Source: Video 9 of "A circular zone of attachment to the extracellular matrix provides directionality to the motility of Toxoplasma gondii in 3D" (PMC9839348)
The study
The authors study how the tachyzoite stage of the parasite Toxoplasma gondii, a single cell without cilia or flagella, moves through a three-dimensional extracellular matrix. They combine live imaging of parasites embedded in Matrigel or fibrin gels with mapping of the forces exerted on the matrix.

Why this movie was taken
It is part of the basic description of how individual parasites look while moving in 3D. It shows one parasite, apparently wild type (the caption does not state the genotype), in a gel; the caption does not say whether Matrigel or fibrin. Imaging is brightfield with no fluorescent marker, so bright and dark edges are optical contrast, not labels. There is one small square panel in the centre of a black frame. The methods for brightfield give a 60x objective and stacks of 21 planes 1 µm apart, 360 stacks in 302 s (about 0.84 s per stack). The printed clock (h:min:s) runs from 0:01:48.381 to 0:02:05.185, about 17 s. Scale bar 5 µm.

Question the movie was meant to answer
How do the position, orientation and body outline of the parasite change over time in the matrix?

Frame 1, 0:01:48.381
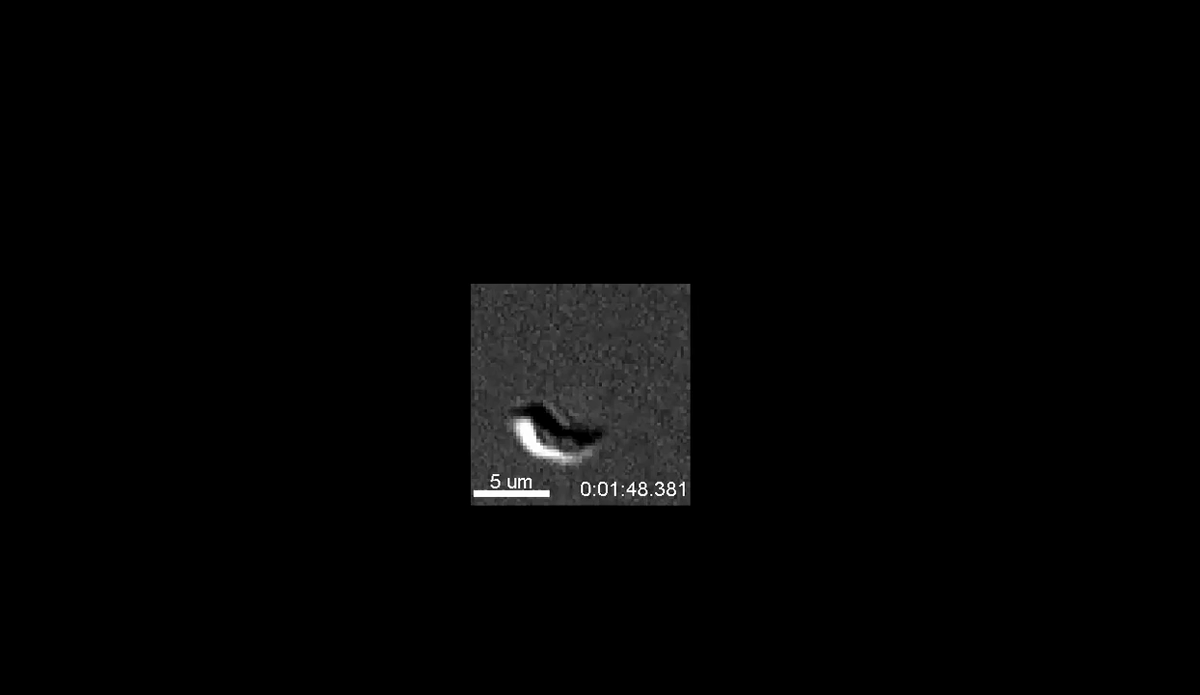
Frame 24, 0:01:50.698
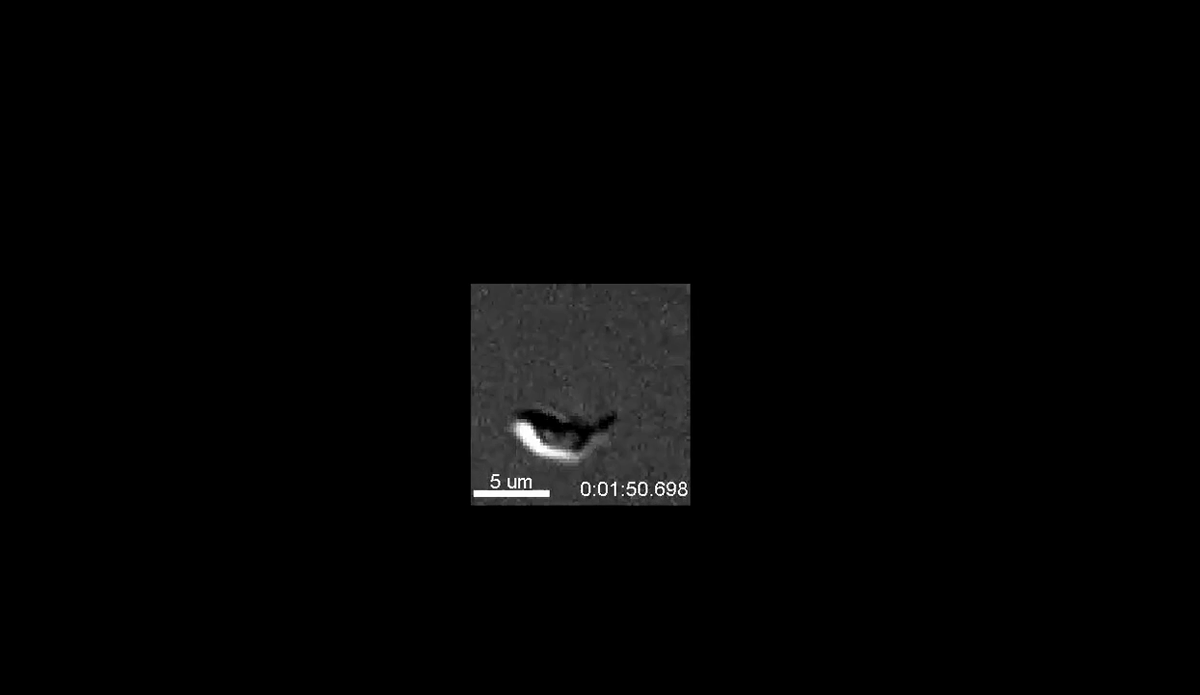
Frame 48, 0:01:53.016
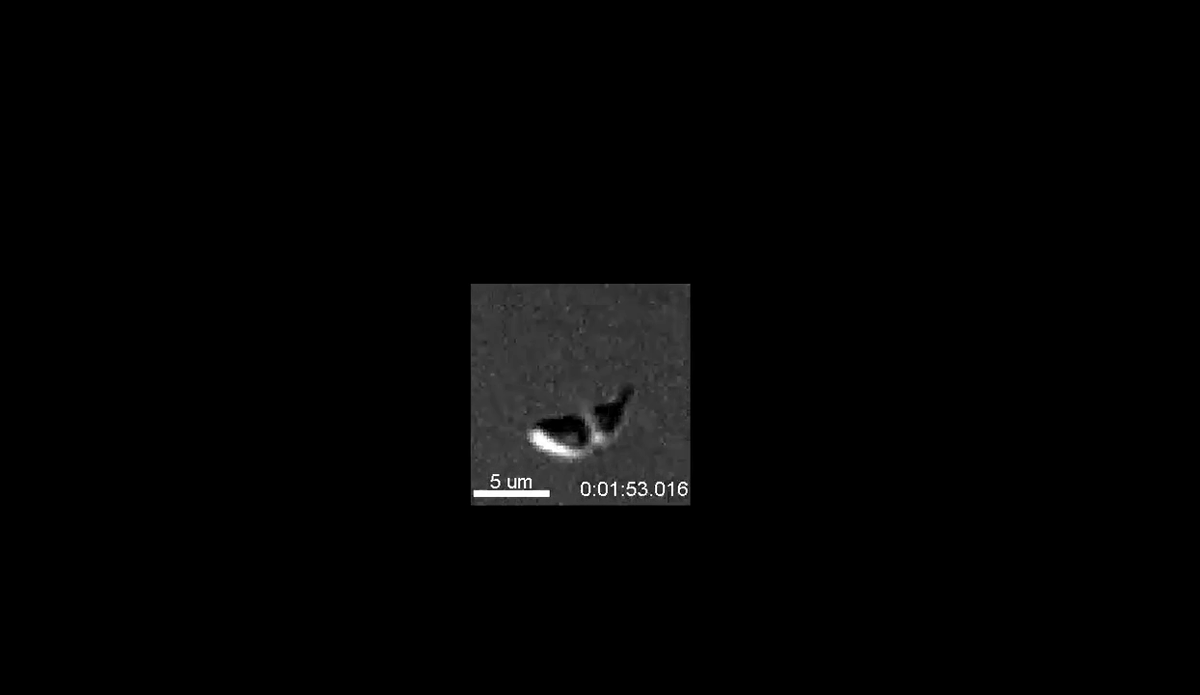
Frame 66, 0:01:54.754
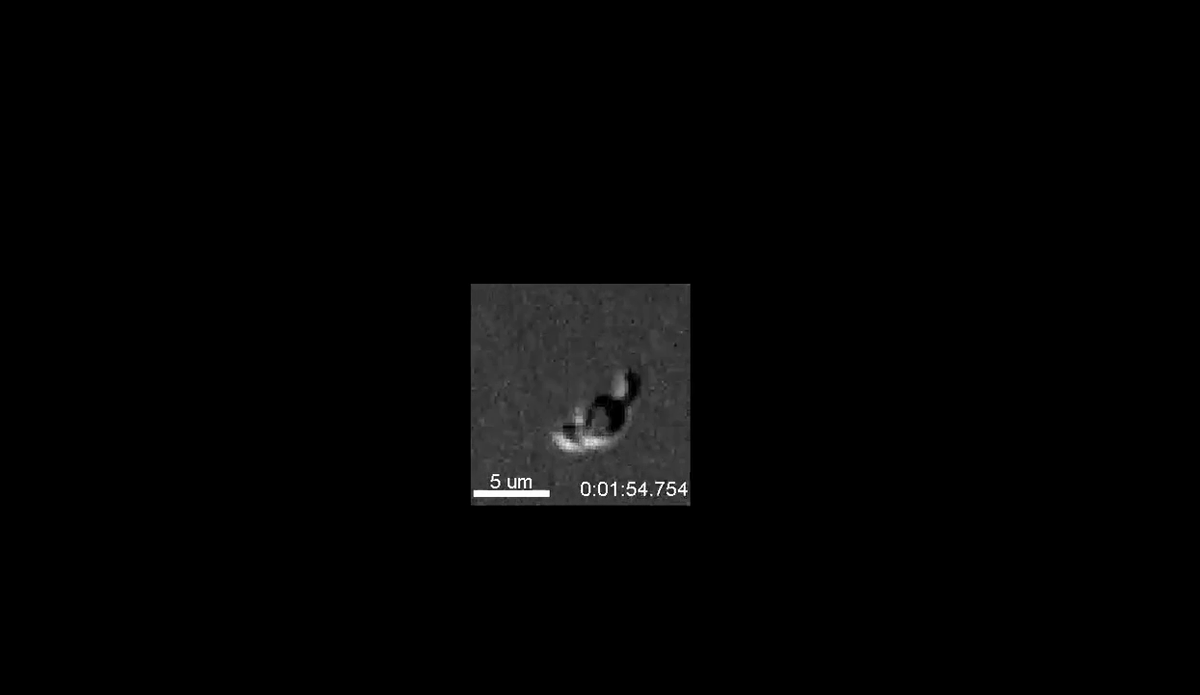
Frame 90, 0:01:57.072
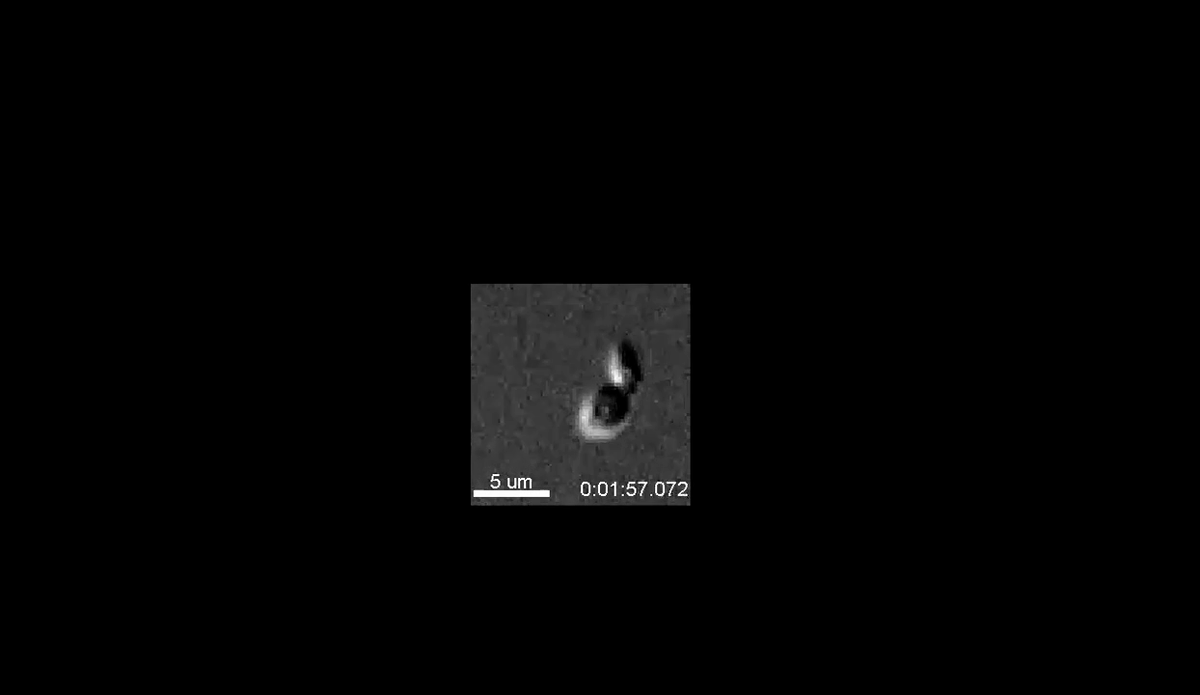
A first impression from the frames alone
A body waist stays nearly fixed in the gel while the whole cell threads through it, then slips slightly rearward. The frames show the front lobe growing at the expense of the rear lobe, across a waist that moves far less than the tip or the back, until the tail clears it. Late in the passage the waist moves about half a micrometre against the direction of travel (notes). A passive rigid pore explains a fixed narrowing but not the rearward slip. A ring of adhesins pulled back on an elastic gel would explain both, as would a pore in a gel that the parasite is dragging from elsewhere. No molecule or gel displacement is visible, so the mechanism is inference. A parasite that builds its own grip ring without a host cell would resemble the moving junction of invasion.

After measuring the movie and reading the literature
Parasite threads through a nearly fixed waist
A Toxoplasma cell in a gel threads its body through a narrow waist that briefly stays almost still, as the source paper already reports; a small late backward shift of the waist is suggested in both clear brightfield movies, but it depends on which edge is measured and may be only rotation or shading.

First, what could not be tested: Video 9 has no beads, no labelled adhesin, no z data and no background texture for a drift check. Cause is therefore untested in this movie.

A single tachyzoite moves up and right through a gel. A waist appears just behind the front tip; the front lobe grows as the rear lobe shrinks, and the tail clears the waist at about frame 74, earlier than the reader said. There are only 21 distinct images.

The first waist is nearly fixed, but only over three or four images. Ridge and lower-band markers stay within about 0.15 um over frames 32-50 while front and rear advance 1.7 and 1.2 um. The second waist is less tidy: it moves forward about 0.7 um before frame 98, and then holds. So 1 of 2 waists here is fixed from early on.

The late rearward shift of the first waist is seen in three markers, 0.4 um on the lower band and 0.7-0.9 um on the ridge and dark-lobe gap. A fourth, the lower hull notch, does not move back. At the second waist the left edge shifts 0.27 um by frame 128 and 0.8 um by the end, while the right edge shifts 0.07 um by frame 128 and the dark-lobe gap stays within 0.3 um. Video 3 is mixed: in the last step before the tail leaves, three contrast markers go back 0.4-0.7 um, but the left outline notch stays. The similar timing is a point for a real slip; the disagreement between markers is a point for rotation, shading and a tapering tail. In Video 2 a bead is drawn toward the parasite but does not test front-to-back bias.

The source paper already reports that constrictions form at the front and stay stationary relative to the matrix, attributes them to a ring of attachment, compares them with the moving junction and shows inward matrix displacement. This movie is its Fig. 5B. The authors looked for an anterior-to-posterior force bias and detected none. The nearest opened precedent for a slipping ring is the static versus capped junction of host-cell invasion.

Verdict: the nearly fixed waist is there and already published; the adhesion-ring mechanism is the authors' own and rests on their data; the rearward shift is a weak lead from two passages with conflicting markers, with about a 15% chance of being true yielding of the ring.

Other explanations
1. True rearward yielding of the ring under the motor's pull, about 25% as main cause of the shift. For: three of four markers at waist 1, same late timing in Video 3 contrast markers, predicted by the linear motor model. Against: outline notches that do not move; the paper found no anterior-to-posterior bias in its fibrin vectors; waist 2 moves forward first.
2. Passive pore, under 10% for the waist. Against: the paper's inward vectors and knockout data. The reader's argument that rearward slip excludes a pore is weak: a cell gripping a pore wall would also drag it back.
3. Stage or image drift, about 10% for the shift; cannot be measured. Unequal sides speak against it as the only cause.
4. Repeated frames as cause: rejected; repeats are display resampling.
Video 2 does not discriminate: a bead ahead of the parasite moves about 0.4 um toward it, then stays within about 0.1 um while the cell passes, then drifts back.

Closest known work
PMC9839348 (opened): same fixed waist, same attachment-ring and moving-junction proposal. Left as new: only the possible late rearward shift, unproven.
PMC6893294 (opened, passages around chosen words): host-cell entry through 'static or capped' junctions depending on firm or loose anchoring. Same: a ring that may hold or slip; differs: host cell membrane, not gel.
PMC4316648 (opening of abstract only): junction anchored to the host cortex; not opened.
PMC11934331 (opened for 'constriction' and 'stationary': no match).
PMC11631758 (opening of abstract only).
Munera Lopez et al. 2022 (pore reading) and the ookinete constriction papers: known only as cited in the source paper.

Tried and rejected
My first report said Video 3 shows no slip; its own numbers show a late rearward step in contrast markers, so that claim is withdrawn. Its claim that waist 2 is fixed omitted an early forward move, now stated. Principal-curve width minima and path-kymograph minima followed shading; kept only for front and rear. Hull notches vary with threshold but are now reported because they speak against the slip. Right-notch values at f134 and later (y = 85, 122-125) are other features and discarded. Video 3 bright minimum before f62 and several width minima are unreliable. Video 7 arrows were not scored.

